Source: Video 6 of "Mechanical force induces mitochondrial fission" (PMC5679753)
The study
The authors apply mechanical stimuli to mitochondria in cultured cells, using motile intracellular bacteria, an atomic force microscope (AFM) or uneven growth surfaces, and film how the mitochondria respond.

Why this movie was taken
It is the control-shRNA condition of the AFM experiments, to be compared with cells depleted of the fission protein DRP1. Live human U2OS cells are pressed at the thin cell periphery with a round AFM tip (2 µm sphere, force set at 15 nN). Red is mCherry-FIS1TM, on the outer mitochondrial membrane (OMM); green is Mitotracker Deep Red, in the matrix; overlap is yellow. The tip itself is slightly fluorescent in the far-red (matrix) channel. Left: merged overview. Right: magnified box, OMM above and matrix below, in inverted grey (dark is signal). Six examples are shown; time is printed in seconds, with force applied at t = 0 near the centre of a red ring, which turns green when the tip is retracted. Blue and yellow arrowheads are the authors' marks on mitochondria of interest. Scale bar 2 µm; frame interval not stated.

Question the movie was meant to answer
What happens to the shape and continuity of mitochondria under the tip, in membrane and matrix, during pressing and after release?

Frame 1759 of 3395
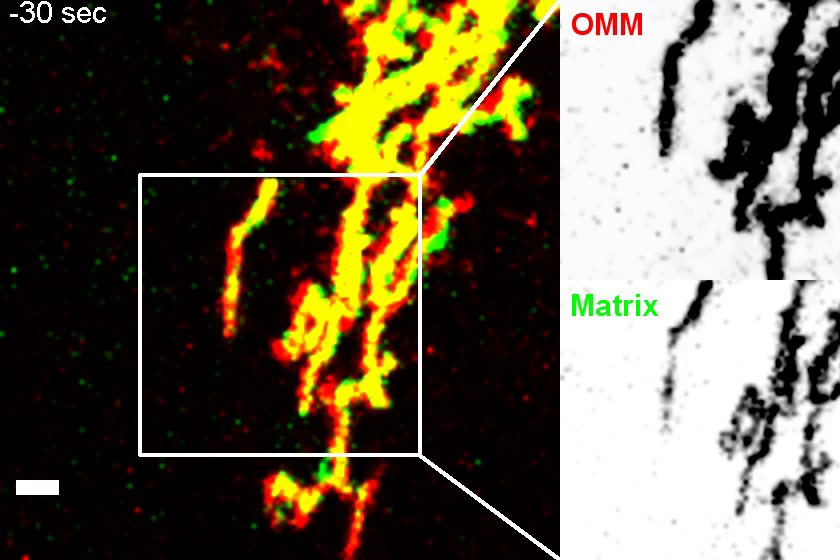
These U2OS mitochondria are at rest, about 30 s before force is applied, and form long tubules and a branched network that thins from a dense mass into single strands, probably toward the flat cell edge. Each tubule has an outer membrane, marked by mCherry-FIS1TM, around an inner membrane that encloses the matrix, marked by Mitotracker. Mitochondria are normally remodelled by a balance of fusion and fission. In fission, as known from other work, ER and actin help narrow the tubule, then cytosolic DRP1 assembles on the outer membrane and constricts it. These control cells keep their DRP1, so the experiment asks whether squeezing alone can start that process, or whether the tubule simply deforms and recovers.

The lone tubule beside the network, roughly 7 µm long, has a continuous outer membrane, but its matrix signal becomes faint and beaded toward its free end. Matrix label is therefore already uneven without pressing, perhaps because the tubule is thinner there or takes up less dye, so a later matrix gap alone would not prove division; the outer membrane must separate too. Small offsets between the labels may reflect movement between exposures. No tubule yet shows a clear break caused by force.

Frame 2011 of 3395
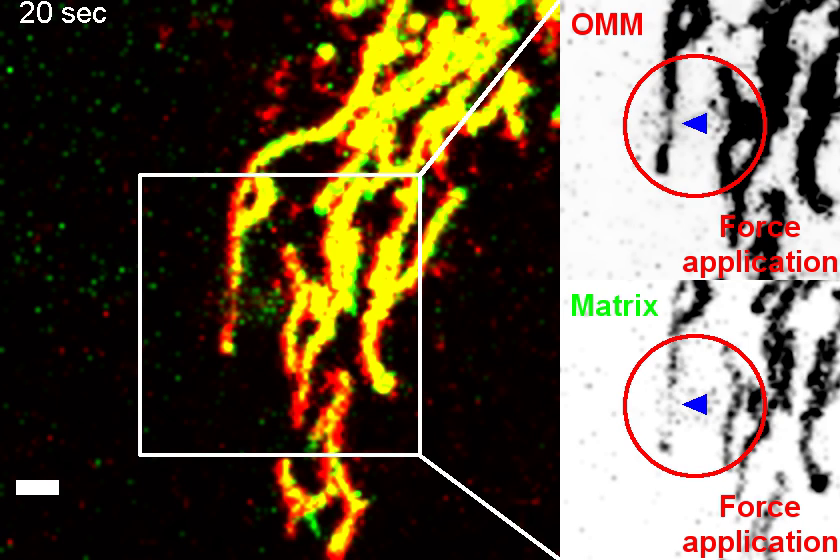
Pressing is now deforming the lone tubule. By 10 s of force, its outer membrane has thinned to a faint neck beside the arrowhead, and at 20 s the neck remains, leaving a slightly swollen free end. The tubule was more even in width at 0 s, so the neck formed within about 10 s of loading. Over the same step the free end advanced by about 1 µm, as if material were pushed outward. The tip probably squeezes the tubule locally and drives membrane and contents to either side. DRP1 is not labelled, so its recruitment cannot be judged, and tilting out of focus could also weaken the signal. A faint OMM trace still bridges the neck, so this is constriction, not demonstrated fission. The matrix is sparse there, but it was already beaded, and tip glow adds speckle.

Before pressing, by −20 s, a strand from the main network had reached the tubule's other end, and a small loop lies there by 0 s; whether they fused is unclear. The neighbouring clump has opened into separate strands, either displaced by the tip or moving normally.

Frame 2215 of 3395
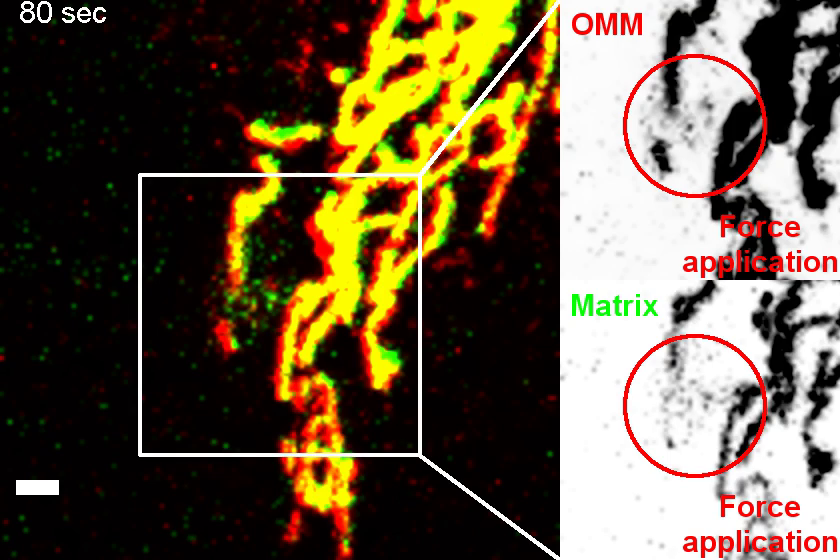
The pressed tubule now appears to have divided. Its outer membrane neck, still faintly bridged at 60 s, is lost by 70 s, where the arrowhead turns yellow. By 80 s a fragment about 1.5 µm long lies roughly 1 µm beyond the parent's new end. The gap persists for two time points and both pieces keep a clear outer membrane signal, so fission is more likely than a focus change, although a very thin tether could be missed. The matrix adds little: it was already sparse, and tip glow fills the gap.

The neck lasted about 50 s before parting, which argues against instant tearing. Squeezing probably made a narrow site where DRP1 could assemble and finish the cut, but only the DRP1-depleted cells can test that.

Several micrometres from the tip, the strand joining the loop to the network separated from the network by 50 s and from the loop by 70 s. This could be spontaneous fission, tension or simply lost contact.

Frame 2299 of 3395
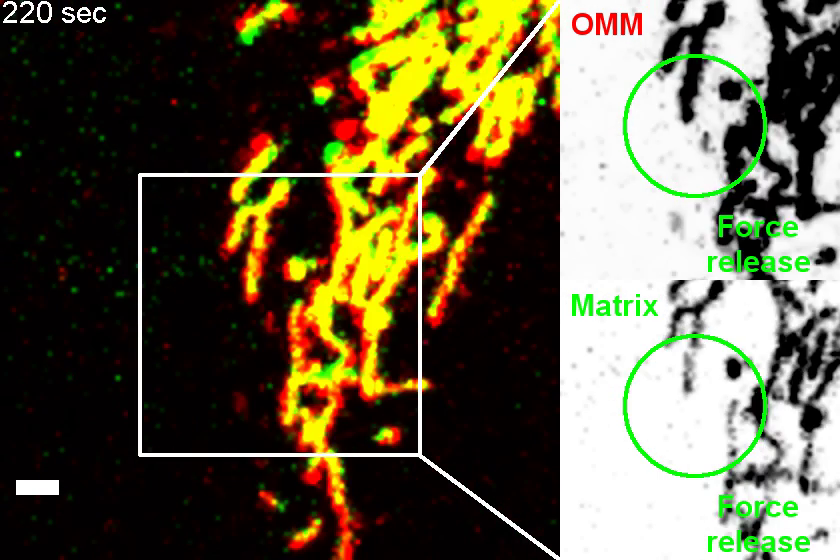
The cut tubule does not rejoin, and its severed piece now travels away on its own, which makes fission by far the best reading. The fragment, a compact mitochondrion about 1 µm long by 130 s, moves about 3.5 µm in the next 10 s and another 2.4 µm by 150 s, while the tip is still pressing and the parent stays put. A tubule that was only flattened, or drawn into a short bridge, could not part like this. A speed of about 0.35 µm/s suits motor transport along microtubules, though neither is labelled. The fragment then slows about 7 µm from its starting place, keeping its outer membrane and showing clear matrix label from about 170 s, so it is an intact small mitochondrion rather than spilled debris.

The tip is retracted between 150 and 160 s and its matrix-channel speckle vanishes, confirming that this was tip glow. The parent still ends inside the former pressing zone in both labels. It remains mobile: its end curls into a loop at 200 s and appears as two arms by 220 s, one reaching back into the pressed zone. This argues against gross rupture, though membrane potential was not measured. A small rounded mitochondrion containing matrix also lies beside the network by 220 s, and it may have divided off spontaneously.

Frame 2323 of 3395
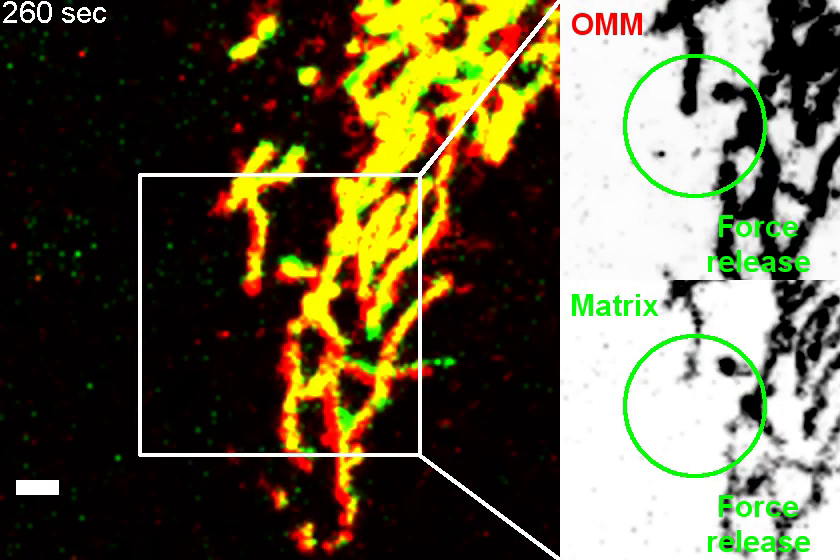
The cut persists at least 100 s after unloading, while mitochondria nearby keep moving and remodelling. The parent's longer arm still ends blindly inside the former pressing zone at 260 s, with outer membrane along its length and faint, beaded matrix. The severed fragment stays several micrometres away with both labels and does not rejoin it, so lasting division is much more likely than reversible flattening.

Fusion probably continues elsewhere on the same mitochondrion. The strand that had come free between the loop and the network drifts back, touches the parent near the fork of its arms at 230 s, and looks continuous with it in both labels from 240 to 260 s, though close overlap could look the same.

In the neighbouring network, a long strand pulls away from its bent side branch between 230 and 240 s, leaving a rounded end, while the branch stays with the adjacent strands. By 260 s, a free rod also appears to join a network strand end to end, but one time point cannot exclude contact. The rounded mitochondrion now shows a narrow stalk toward the network, so it may have been a tethered bulge or have reconnected, which weakens my suggestion that it had divided off.

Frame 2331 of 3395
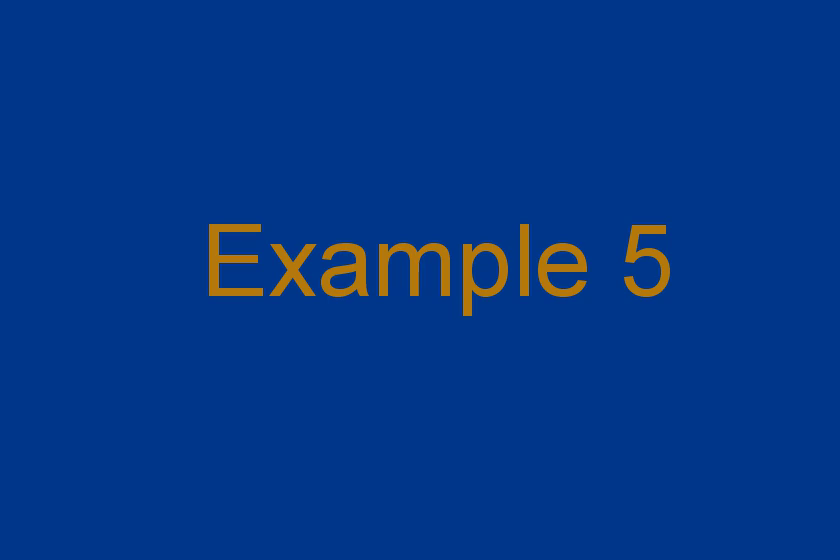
No mitochondria are visible here: a title card ends the previous example at 260 s and introduces Example 5. The card adds no biological evidence, so the severed tubule's later fate, including any refusion after 260 s, is unknown.

That tubule narrowed under the tip, lost outer membrane continuity after about 70 s of force, released a fragment that moved off independently, and stayed divided for at least 100 s after release. This order fits squeezing that produces a constriction, which the fission machinery then probably cuts. One tubule cannot establish cause, because mitochondria away from the tip also separated during the recording.

The next example is a separate trial, so its mitochondria should not be read as a continuation of these. A repeat of necking followed by an outer membrane break under the tip would strengthen the link to force, while a tubule that flattens and recovers its outline would point to reversible deformation.

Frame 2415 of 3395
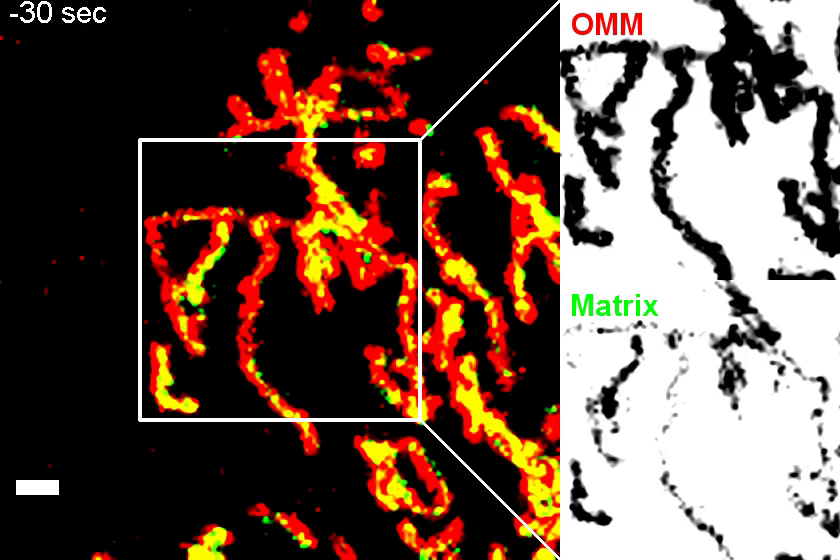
In this new trial, the mitochondria are at rest, 30 s before force, so this is the baseline. They form a branched network: a thick mass rich in both labels gives off thinner tubules toward a region empty of mitochondria, probably the flat cell edge. One curved tubule, roughly 11 µm long, has an outer membrane of fairly even width and no neck. A fainter outer membrane strand seems to link its upper end to the thick mass, although overlap could look the same.

The matrix again does not match this continuity. It is faint and broken along the tubule's middle but stronger toward its lower end, while the branch beside it is well filled. Uneven dye uptake, inner membrane organisation or a thin matrix could explain this. As in the previous example, a matrix gap under the tip would therefore not show division; a new, lasting outer membrane break would be the better evidence. The tip's target is not yet marked.

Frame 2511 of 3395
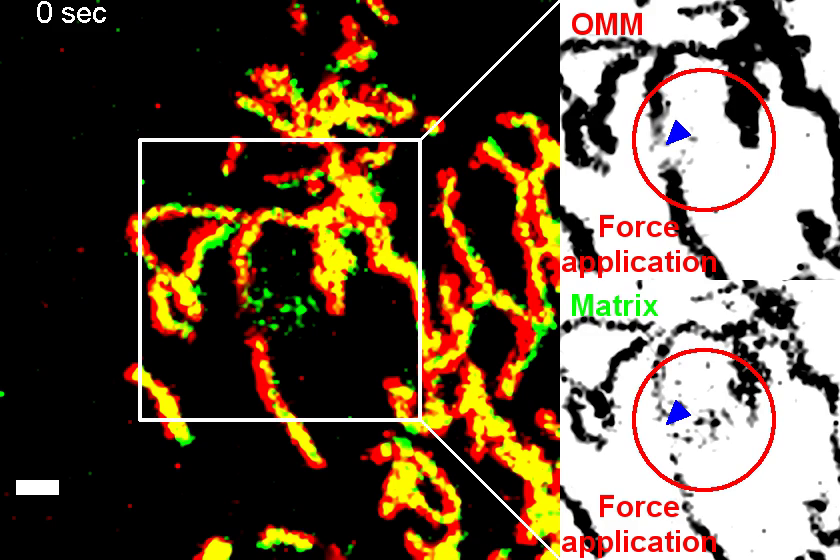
Pressing has locally disrupted the curved tubule. Its outer membrane was continuous and fairly even at −10 s, but as force begins it fades over about 2 to 3 µm beside the arrowhead, with an almost empty stretch of roughly 1 µm. The loss is confined to the neighbourhood of the 2 µm tip, where new matrix-channel speckle is mostly tip glow, while a thick branch at the other side of the ring keeps a strong outline. Local compression is therefore likelier than general signal loss.

Fission is not yet shown. Faint outer membrane traces remain near the gap, so the tubule may be flattened, pushed out of focus or drawn into a thin bridge. Persistence after release would distinguish a cut.

The tubule's matrix label was already more continuous by −10 s, so part of the earlier patchiness was probably weak detection or focus. Its upper end now arches into the thick mass in both labels, supporting the suspected connection.

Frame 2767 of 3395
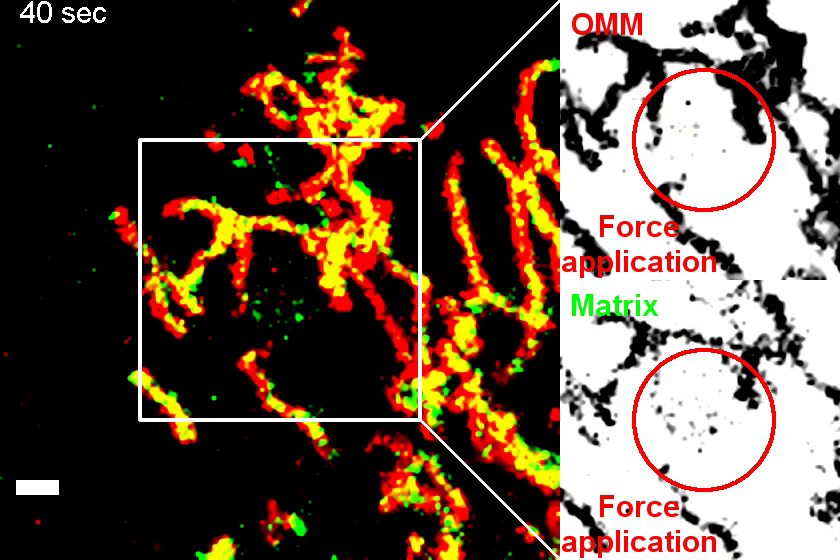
The pressed tubule now appears to have divided. A faint outer membrane bridge still crosses the narrowed site at 10 and 20 s, is lost by 30 s, and by 40 s the lower piece has bent away, widening the gap to roughly 2 µm. Such recoil and independent movement fit two separate mitochondria better than one flattened under the tip, although a very thin tether could be missed and the load is still on. As in the first trial, a narrowed phase preceded separation, here lasting at least 20 s. That leaves time for DRP1 to act but doesn't show that it did. The matrix is too sparse to add proof.

Outside the ring, the horizontal strand also loses its corner link to the neighbouring loop by 20 s, so separation isn't unique to the tip. By 40 s a strand with outer membrane but little matrix label extends from the thick mass. It was a short bud at 30 s, and motors probably drew it out, unless an existing tubule merely shifted.

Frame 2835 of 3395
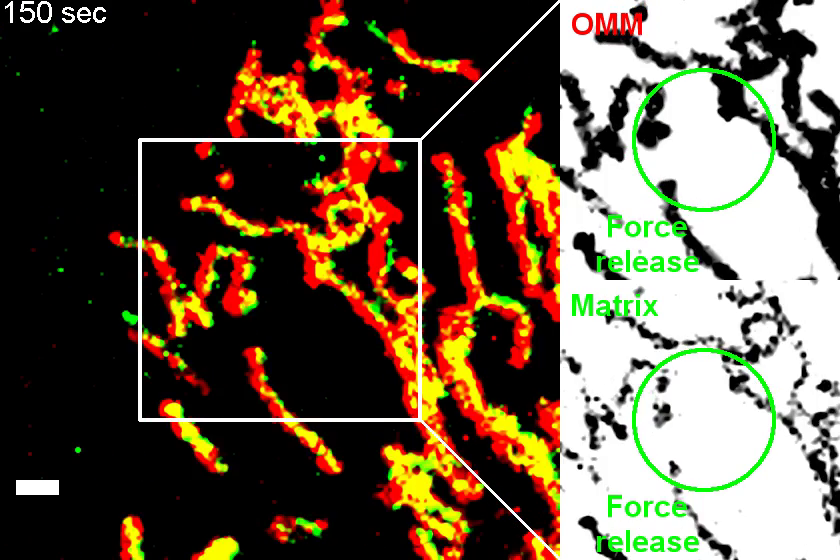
The cut outlasts the load, as in the first trial. The tip is withdrawn between 80 and 90 s and its matrix-channel glow disappears, yet the two outer membrane ends stay apart: the gap is about 2.4 µm just after release and still about 1.5 µm at 150 s. Both pieces keep a clear outer membrane and some matrix label, so lasting fission with resealed ends is likelier than flattening or gross rupture. The gap narrows as both pieces shift, so the ends are drawing closer, but they have not yet met.

The upper piece keeps remodelling: by 100–110 s, its arch has parted from the horizontal strand, and by 150 s its stump ends in a small bulb. That second separation, just outside the ring, may be spontaneous fission or loss of overlap.

Across the former pressing zone, the blunt thick branch gives way by 100 s to a strand apparently continuous with a neighbouring tubule in both labels. Fusion is possible, though sliding overlap could mimic it. If real, fusion still works in this cell.

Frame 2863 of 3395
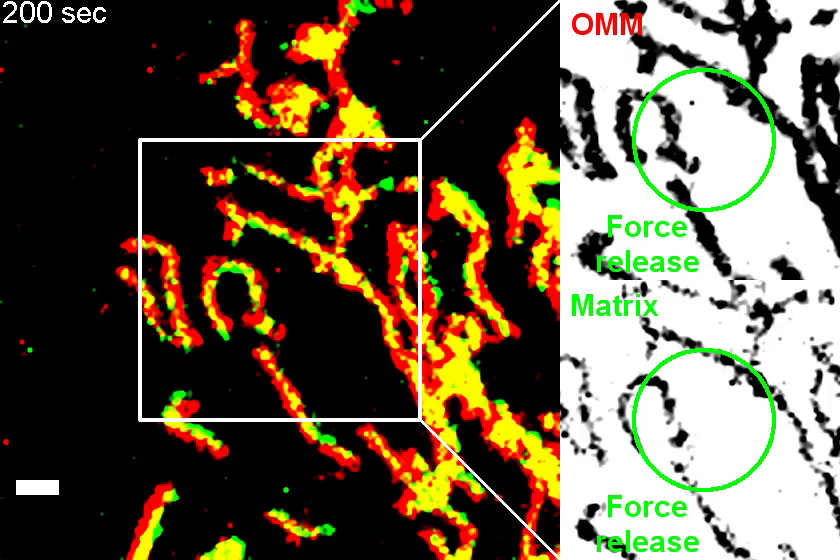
The severed ends meet, but do not clearly stay joined. The upper piece's bulbed end stretches toward the lower piece from 160 s, nearly touches it at 170 s, and forms an apparently continuous outer membrane trace at 180 s. A narrow gap is back at 190 and 200 s, but it is only about 0.4–0.5 µm wide, close to what this microscope can resolve, so a thin remaining bridge cannot be excluded. Brief contact fits best. Transient "kiss-and-run" fusion, in which fission soon follows fusion, is known from other cells (PMC3359327) and is possible here, but the faint matrix cannot show it, because both pieces carry the same dye. The earlier wide gap, more than the small reopening, is the stronger evidence that these really are two mitochondria, about 100 s after the load came off.

The upper piece also separates from the neighbouring tubule at its other side by about 170 s, becoming a free horseshoe. This occurs outside the former pressing zone and without load, so it is probably spontaneous fission or loss of overlap, perhaps helped by motor-driven pulling.

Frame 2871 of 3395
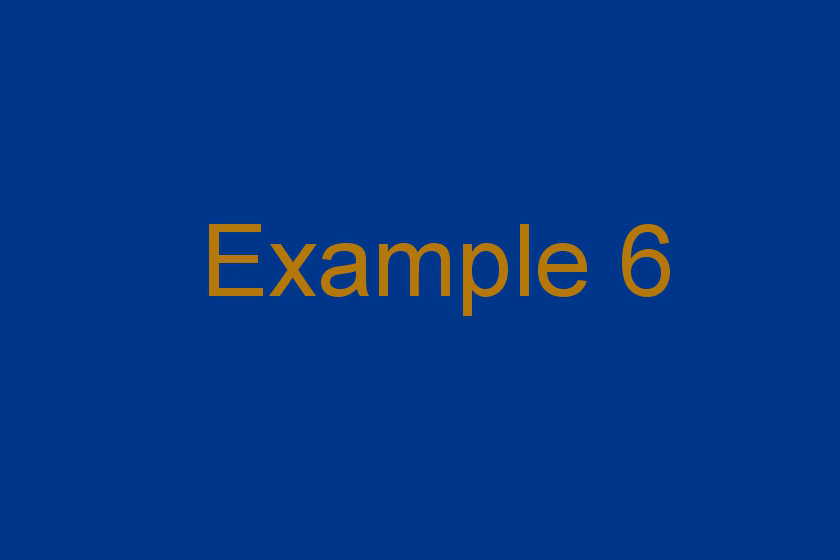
No mitochondria are visible here: a title card closes Example 5 at 200 s and introduces Example 6, so whether the two severed pieces met again later is unknown.

The fifth trial repeated the order seen in the fourth. A pressed tubule thinned under the tip, lost its outer membrane bridge after about 30 s of force, compared with about 70 s before, and ended the recording apparently as two pieces, although after their brief contact only a narrow gap parted them. Two tubules dividing at the loaded site make chance less likely, but separations away from the tip in both trials show that these networks also remodel without direct pressing. The variable delay would suit a squeezed neck waiting for the fission machinery, probably including DRP1, although differences in tubule width or tip position could also explain it.

Example 6 is a separate trial and needs its own baseline.

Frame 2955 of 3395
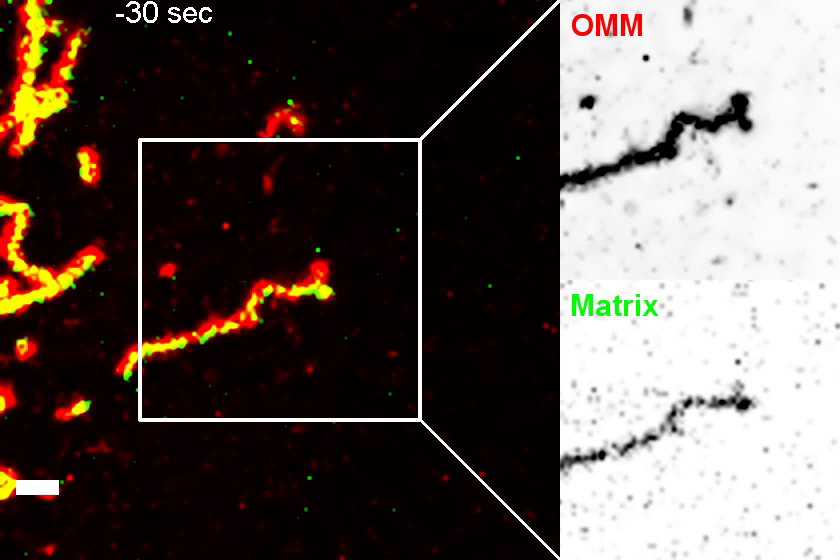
In this third trial the mitochondria are again at rest, 30 s before force. A single tubule, roughly 11 µm long and kinked twice, lies apart from the denser network, probably in the thin cell periphery. Its outer membrane is continuous and has no obvious neck, and both ends are free, so it is probably one separate mitochondrion. Short mitochondria near the network contain both labels, so small separate organelles exist here before any pressing.

The matrix follows nearly the whole tubule, beaded but with only narrow gaps, making it a better second readout than in the earlier trials. At the outer end, the outer membrane forms a small knob with little matrix label beside a matrix-rich tip, perhaps a bud or a fold.

One nearby outer membrane spot lacks clear matrix label. It could be a mitochondrial remnant or a peroxisome, since FIS1 also reaches peroxisomes in other work. The tip's target is not yet marked.

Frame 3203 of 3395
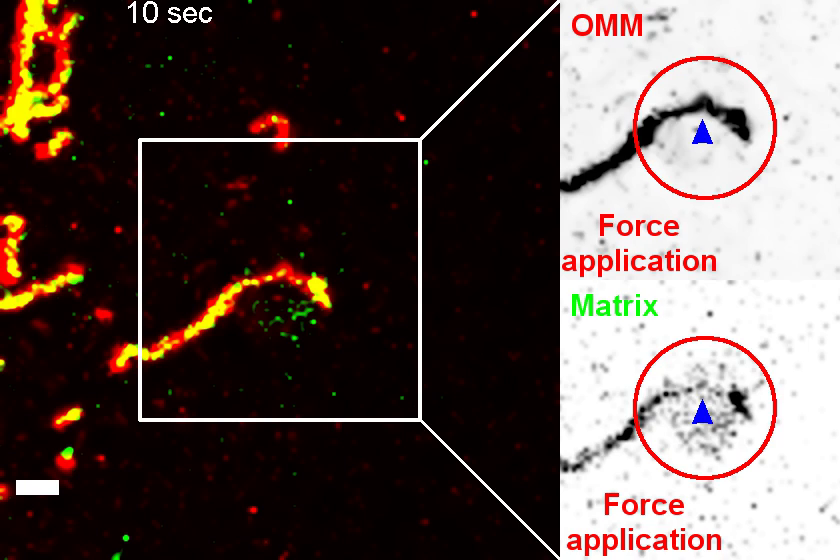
Pressing is narrowing this tubule without yet dividing it. As force begins, its outer membrane becomes thin and slightly beaded over the arch beside the tip, and at 10 s a stretch of roughly 2 to 3 µm remains slender but continuous. Matrix label is faint there, yet the free end, only weakly labelled at −10 s, becomes nearly twice as bright, and the inner flank looks thicker too. Squeezing may therefore push matrix to both sides. Bunching of the end could also brighten it, and so could the tip's own far-red light, because the free end lies only about 2 µm from the ring's centre. The densest glow lies inside the arch, so the tubule may be bent around the contact as well as compressed.

The terminal knob had gone by −10 s, so it was more likely a fold than a stable bud. Also by −10 s, a strand in the denser network had separated from its neighbour, showing that fission or loss of overlap occurs here before any force.

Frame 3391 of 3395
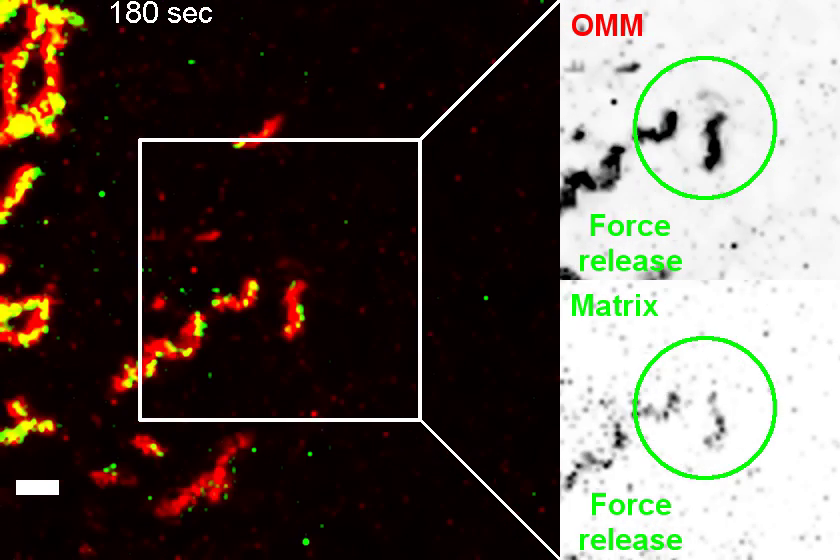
The third pressed tubule divides too, and faster. Its outer membrane still crossed the thinned arch at 10 s, but a gap of about 1 µm has opened beside the tip by 20 s. The severed end, first compact, has lengthened into a rod. The tip is withdrawn between 70 and 80 s, yet the pieces remain apart for the next 100 s as the parent draws back and the fragment turns, so lasting fission fits better than flattening. The shorter delay makes mechanical tearing harder to exclude, although both pieces keep some matrix, which argues against gross rupture.

The fragment's matrix signal falls by about 70% within 20 s of the tip leaving, while its outer membrane and the distant network barely change, so general bleaching is not the cause. Its brightness under load was therefore probably tip light or reversible squeezing, rather than matrix permanently pushed into the end; a late loss of membrane potential is less likely but possible.

Near the edge of the former pressing zone, the parent thins by 160 s and shows a second break in both labels at 170 s that reaches about half a micrometre by 180 s. This could be delayed or spontaneous fission, or a thin bridge.

All three tubules followed thinned with separated; DRP1's role still needs the depleted cells.

